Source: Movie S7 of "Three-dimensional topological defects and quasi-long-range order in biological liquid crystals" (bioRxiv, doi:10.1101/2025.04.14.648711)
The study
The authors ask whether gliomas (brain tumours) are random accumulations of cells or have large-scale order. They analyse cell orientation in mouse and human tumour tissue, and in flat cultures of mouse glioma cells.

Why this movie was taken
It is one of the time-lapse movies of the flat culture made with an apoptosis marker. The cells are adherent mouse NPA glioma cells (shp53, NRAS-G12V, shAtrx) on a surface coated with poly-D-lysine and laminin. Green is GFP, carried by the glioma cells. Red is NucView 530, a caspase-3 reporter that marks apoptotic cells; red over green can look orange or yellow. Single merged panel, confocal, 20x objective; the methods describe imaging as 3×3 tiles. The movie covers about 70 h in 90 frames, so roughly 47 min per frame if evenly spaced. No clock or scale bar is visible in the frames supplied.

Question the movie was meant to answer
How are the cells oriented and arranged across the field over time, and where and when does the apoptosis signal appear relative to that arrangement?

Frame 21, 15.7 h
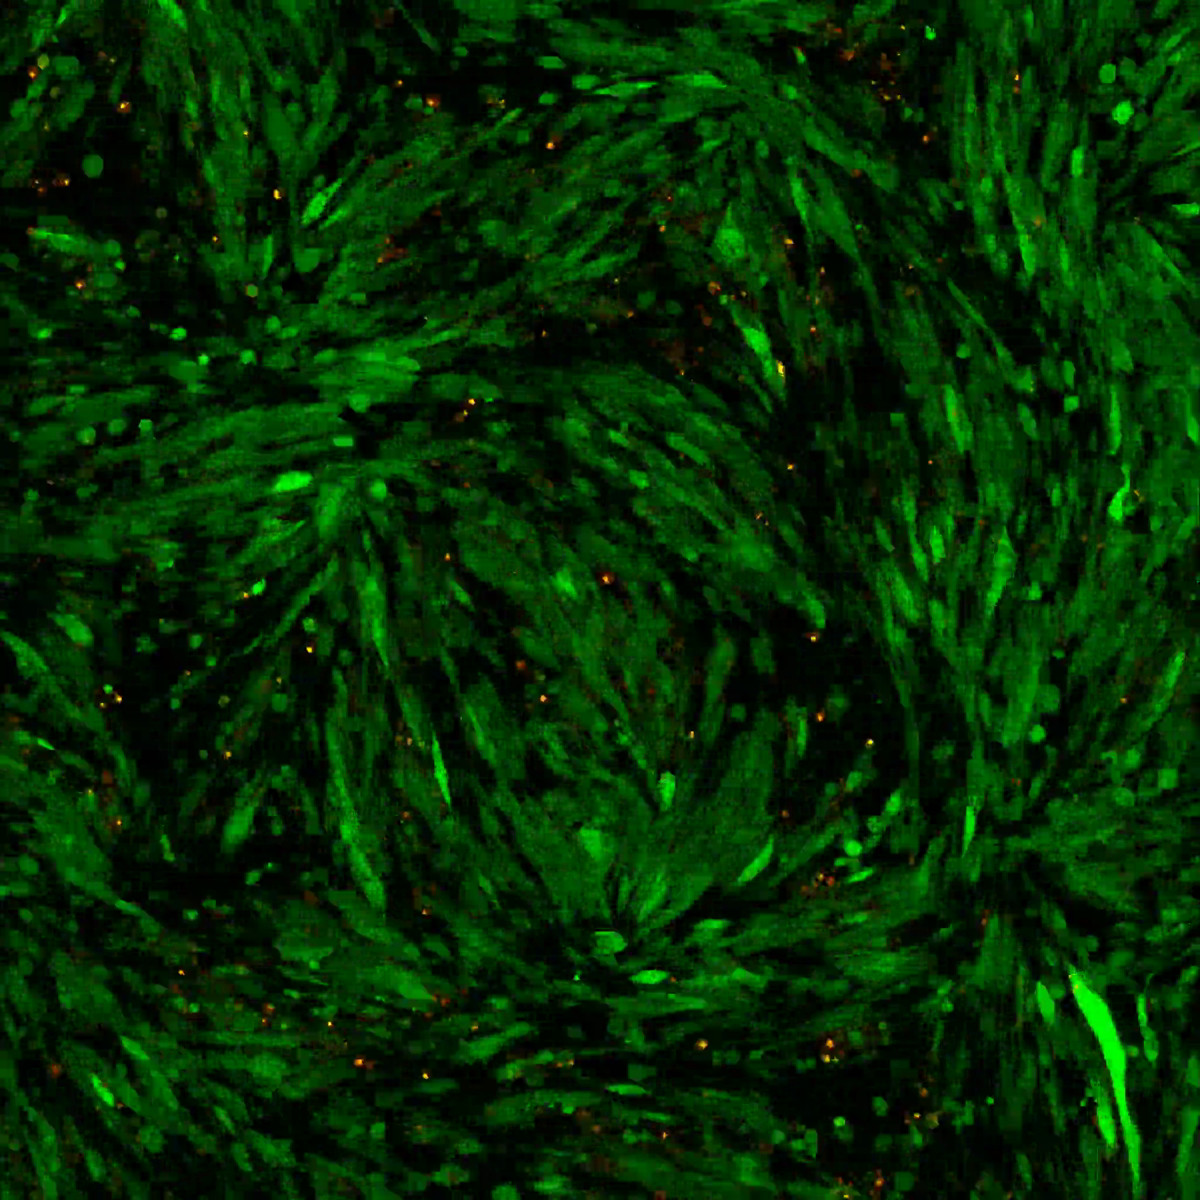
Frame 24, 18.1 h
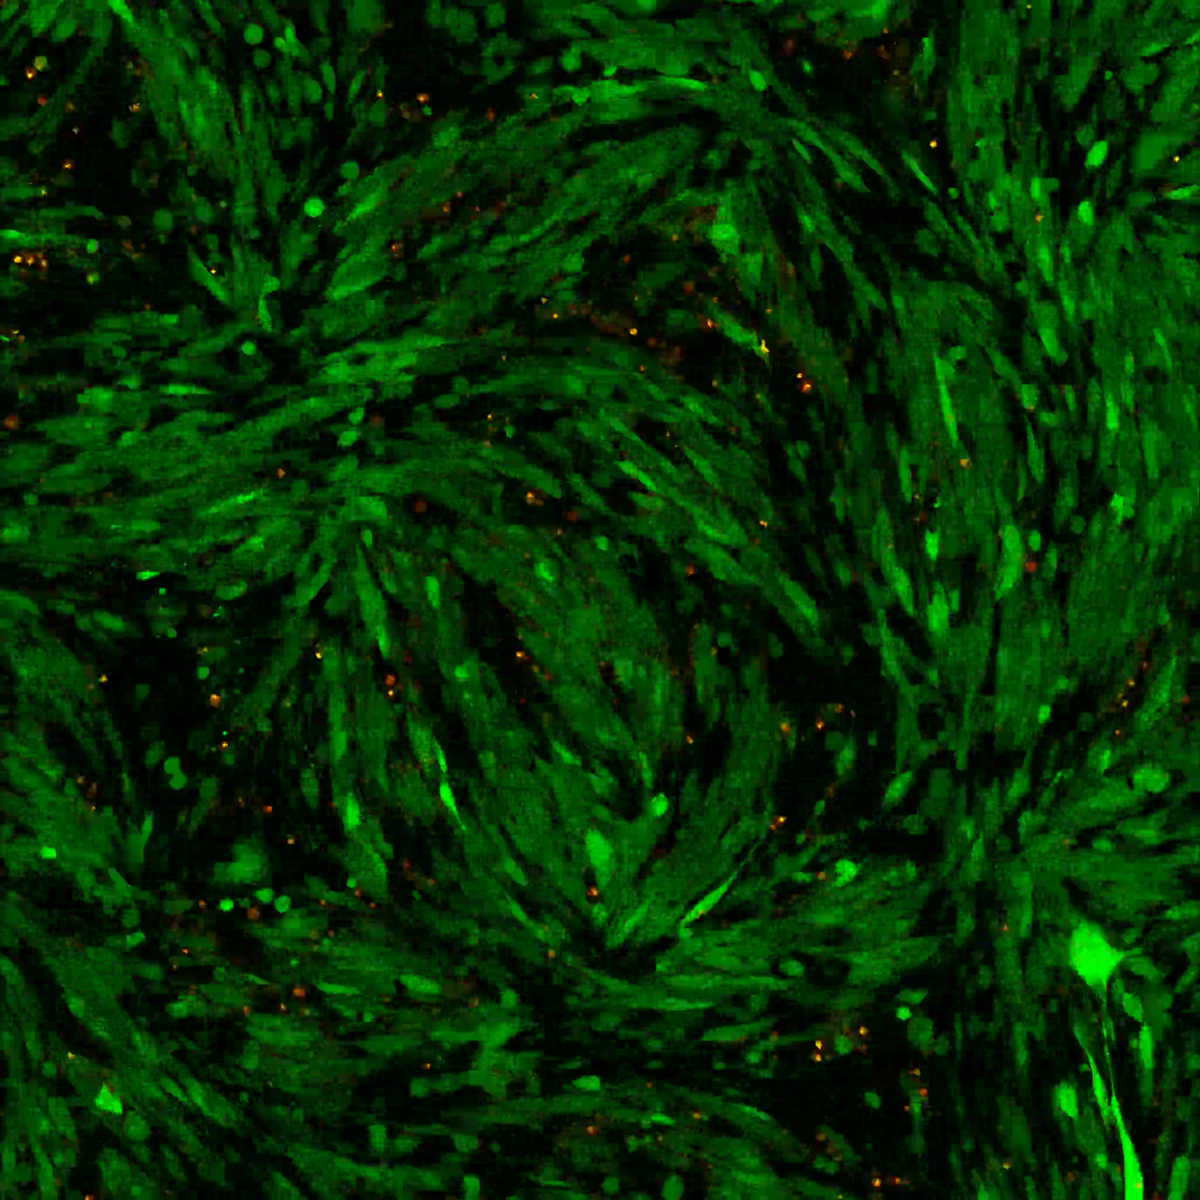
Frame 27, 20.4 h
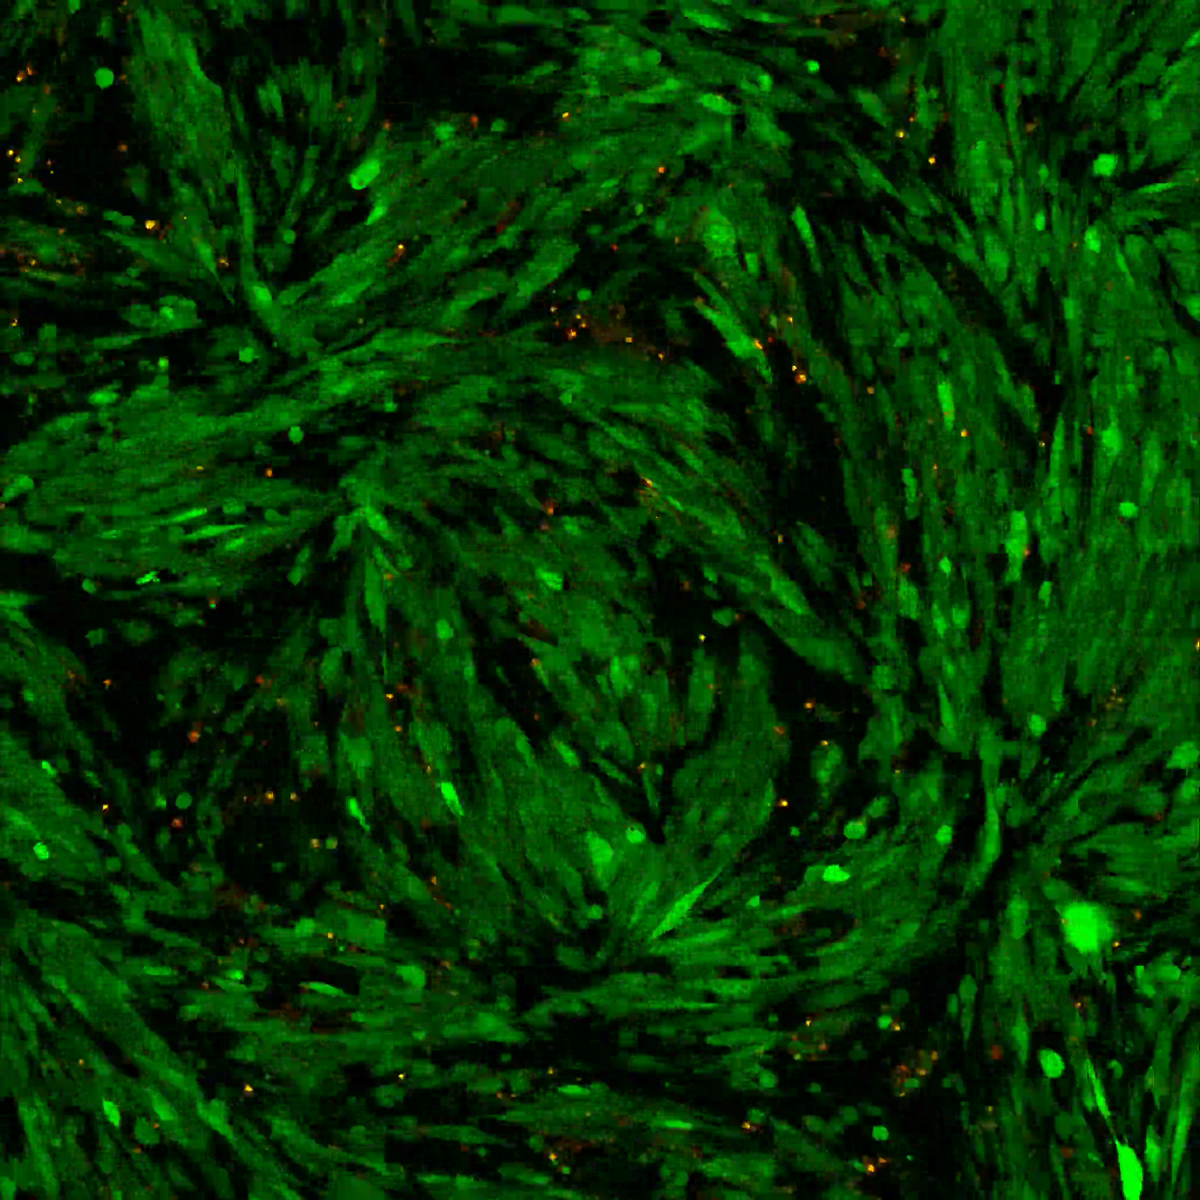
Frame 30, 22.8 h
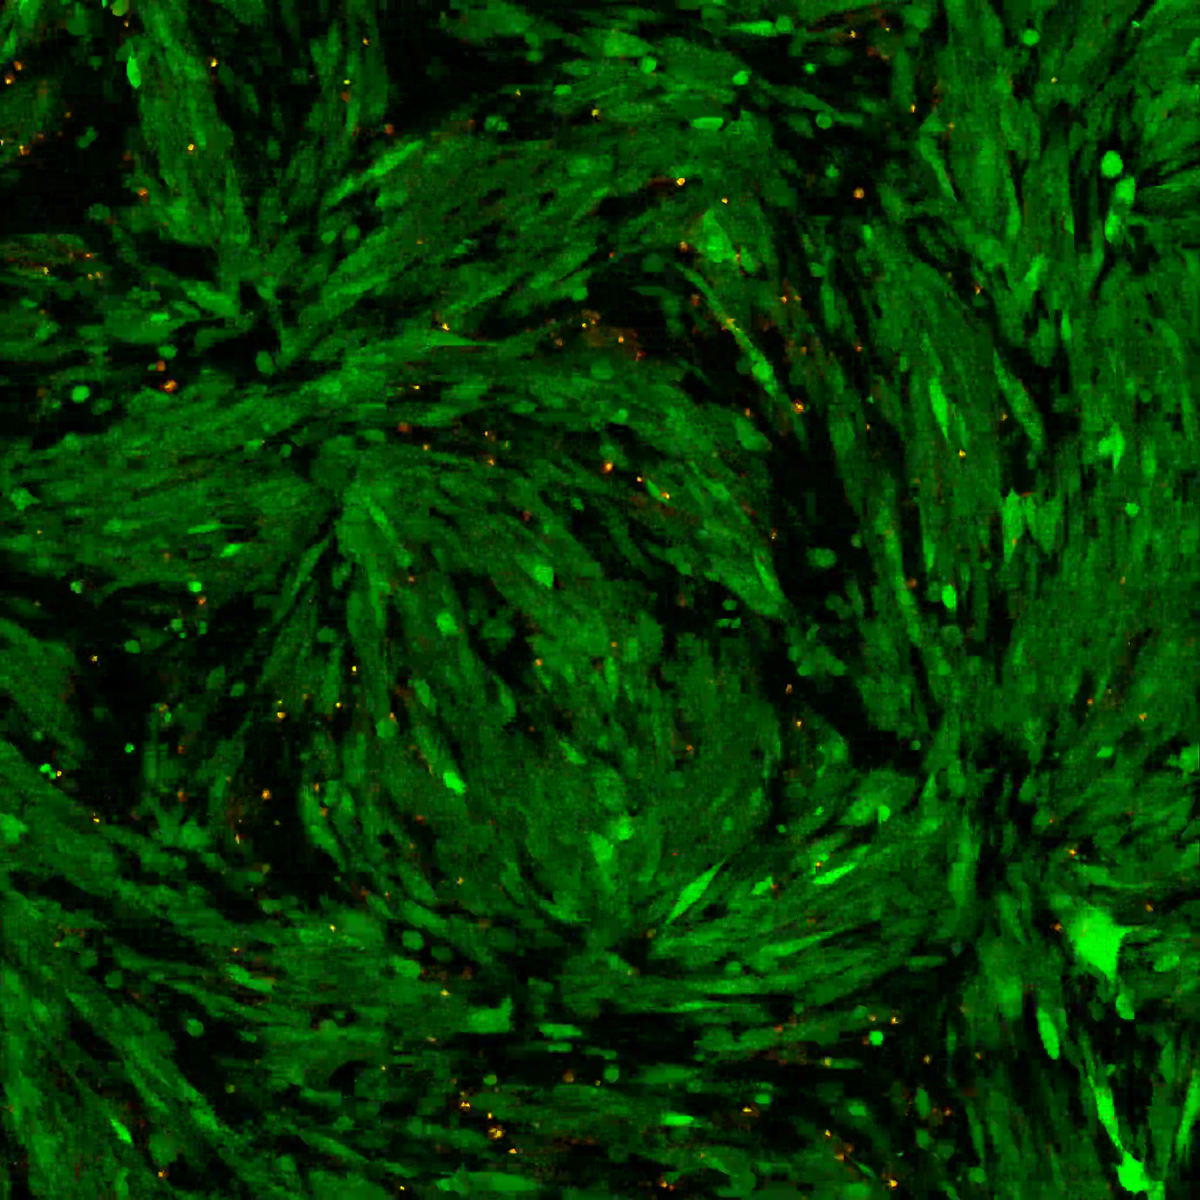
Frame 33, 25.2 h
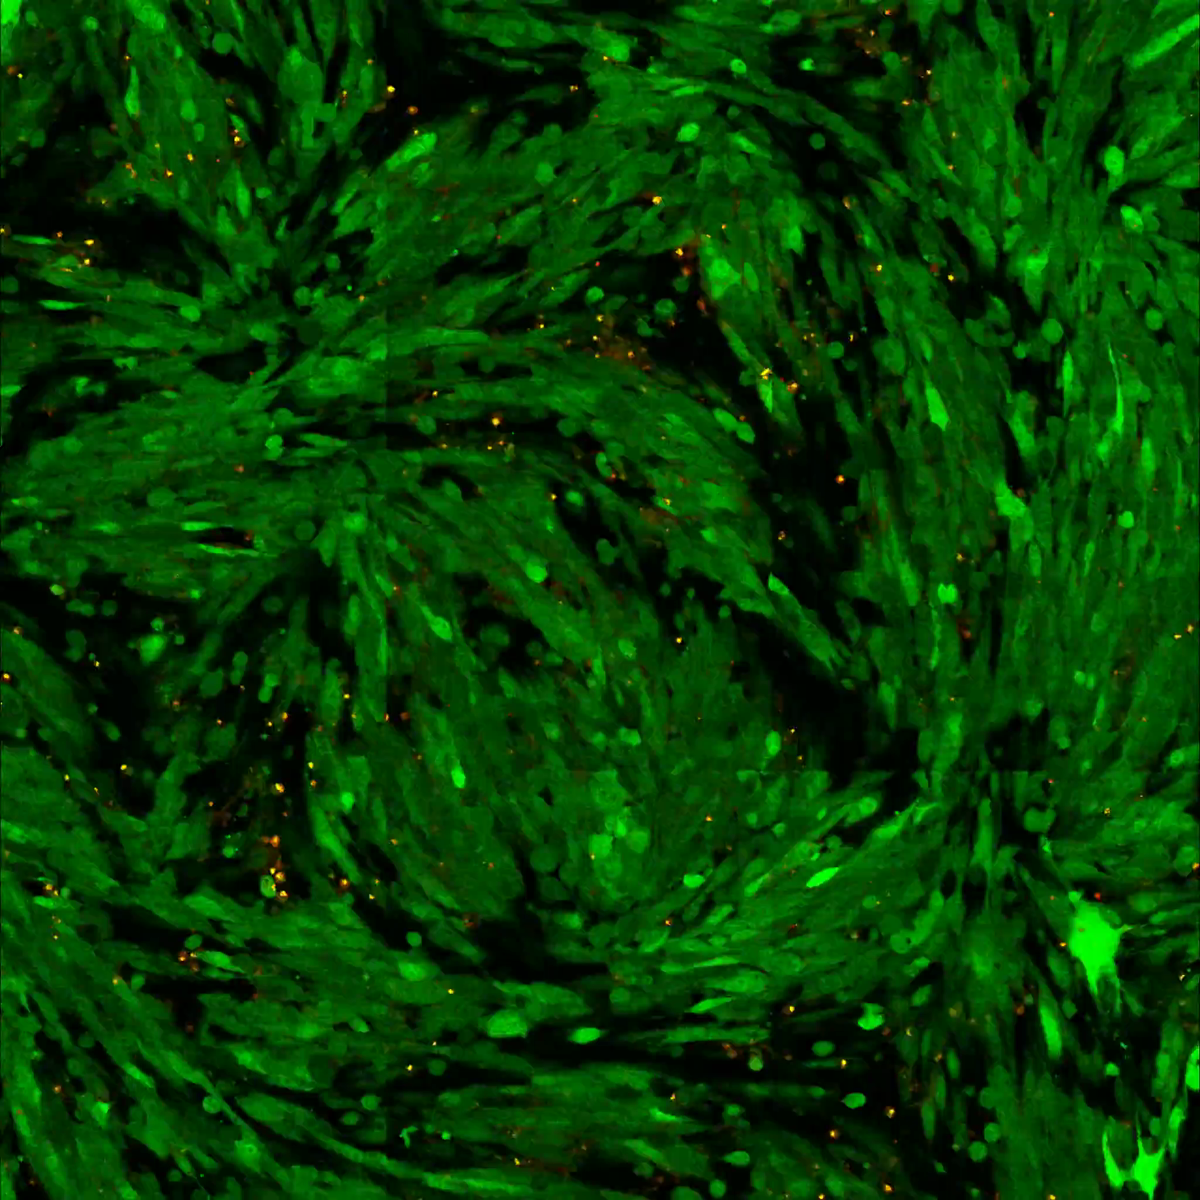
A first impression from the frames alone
Caspase-3 signal favours three-way (-1/2) sites and spares fan convergences (+1/2), the reverse of the epithelial pattern. Frames and earlier measurements: between about 14 and 40 h, NucView spot density is about one third of the field average at fan convergences and about 1.7 times average at three-way sites, where GFP is also lower. Established knowledge: in MDCK epithelia, apoptotic extrusion concentrates at +1/2 defects, where cells are compressed. In neural progenitor cultures, cells gather at +1/2 sites and leave -1/2 sites. Inference: these glioma cells may behave like neural progenitors, with death tied to depletion and loss of contact rather than compression. The contrast fades after about 53 h, which would fit a second, density- or nutrient-driven mode of death. Few defects per field and debris settling in sparse sites are the main weaknesses.

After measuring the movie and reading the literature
Dying-cell signal avoids comet-shaped defects in glioma sheets
In two films of flat glioma cell sheets, the cell-death signal is scarce where cells fan out from a point and, on average, abundant in thin spots where three streams meet; the paper already reports this, and our counts add that the scarcity at fans is not explained by local cell cover, while the excess at three-way spots holds less firmly.

Glioma cells in a flat dish line up into streams. Where the pattern breaks there are comet-like fans (+1/2) and three-way junctions (-1/2). The first reader saw the caspase-3 signal avoid the fans and favour the junctions.

What could not be tested comes first: no cell was followed from intact to dead, stress was not measured, and only two fields from one date carry the reporter. Cause is therefore open.

The observation is correct. With automatic defects, NucView spots in frames 19-52 are 0.39 of the field average at fans and 1.76 at junctions, where GFP cover is 0.72; S8 gives 0.51 and 1.97. In S8 only 3 of 5 long-lived junctions show the excess. The contrast weakens with time even at fixed sites.

The main worries were debris and density. I counted only newly appearing spots and compared them with defect-free places of equal GFP cover and brightness. Fans keep their deficit: 0.51 in the main movie (7 of 7 long-lived sites below 1) and 0.68 in S8 (6 of 7). Spots there are not dimmer than elsewhere. Against this, including dim spots shrinks the main deficit to 0.83, and at the highest threshold the S8 interval reaches 1.08. Planted rates were recovered on average, with wide single-run scatter.

Junctions are less secure. New spots are 1.35 of matched places in the main movie (6 of 8 sites above 1) and 1.15 in S8 (3 of 5; interval 0.61-1.62). Thin cover explains part of the standing excess, since matched places reach 1.21-1.24, but not all of it. Spots last slightly longer at junctions, though chance links are commoner there, and they do not move inward. Thinning is slight before much red appears and deepens together with it, so cause and effect cannot be ordered.

The neural-progenitor comparison is half supported: junctions are thin here and in S5 but not in S6, and fans show little gathering; the paper's nuclear count there is 0.93.

The paper already reports and plots the central result: apoptosis 0.67 at +1/2, 1.32 at -1/2, 1.04 at random places (Fig. 4; text). It uses standing fluorescence. Figs S16 and S17 show defect dynamics only. The opposite +1/2 link in epithelia is described in PMC10112887.

Verdict: real and already in the source paper. What is left is a refinement: in these two movies, sparing at fans is the sturdier half and does not follow from density, while a junction effect on new death beyond density is shown in one movie and undecided in the other.

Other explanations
Density alone: rejected for the fan deficit in both movies; not rejected for new spots at -1/2 in S8. It does not account for the whole standing -1/2 excess. About 10% as sole cause.
Debris drifting into pockets: no net inward motion (-0.24±0.18 px per frame main, +0.19±0.19 S8). About 5%.
Longer residence at -1/2: spots last 2.66-2.77 frames against 2.35-2.36 elsewhere, but chance links are also commoner there (0.18-0.19 against 0.13-0.14), so the difference may be partly an artefact of crowding. Possible contributor.
Hidden or quickly cleared death at crowded fans: spots there are not dimmer than elsewhere (48 vs 46 main; 57 vs 48.5 S8), which speaks against simple masking, but they last less long (1.83-2.01 frames) and dim spots weaken the main deficit. Not excluded, about 20%.
Death makes the gap, and the gap makes the trefoil: cover at future -1/2 sites is already 0.81-0.93 in frames 1-7 with few spots, but most of the fall to about 0.65 comes with the red signal. Direction undecided.
Green-red crosstalk: pixel correlation 0.07-0.26; it would raise, not lower, red at bright GFP. Under 3%.
Neural-progenitor-like gathering at +1/2: GFP cover only 1.01-1.05 here and the paper's nuclear count is 0.93; not supported.

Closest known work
PMC12247727, the source study (read by DOI at passages, checks, with Fig. 4): same finding, cells and movies. Left over here: new-spot counts, matching for cover and brightness, and the fade with time.
PMC10112887 (opened at passages): an epithelial extrusion model; it states that experiments (Saw 2017) link extrusion strongly to a subset of +1/2 defects and more weakly to -1/2. Opposite sign at +1/2, different cells and readout.
PMC13469578 (opened at passages): simulated holes from separating +1/2 pairs; no apoptosis in the passages read.
PMC10019763, PMC10372565, PMC11095212 (not opened; abstracts only): myoblast layering, fibroblasts at integer defects, glioma oncostreams.
Saw 2017 and Kawaguchi 2017 themselves were not found in the open set; the neural-progenitor comparison rests on established knowledge.

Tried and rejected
Uncorrected new-spot counts made the -1/2 excess nearly vanish (1.25 main, 0.98 S8), but old spots block about 17% more area there; corrected in a check. My earlier statement that thin cover and lingering debris explain most of the -1/2 excess was withdrawn: matched places reach only 1.21-1.24 and matched new spots in main stay at 1.35. A single-draw injection gave 0.97 in S8 for a planted 1.5; 60 repeats showed sampling noise. Varying smoothing, threshold and exclusion radius: +1/2 stayed at 0.46-0.84, -1/2 ran from 0.84 to 1.67 in main and S8 together with main up to 1.77. Requiring new spots to lie on GFP one frame earlier gives -1/2 1.21 main against 0.69 matched, and 0.64 S8 against 0.70 matched: again main yes, S8 no. Tracking single cells back to intact GFP was not attempted (47 min steps, compression).

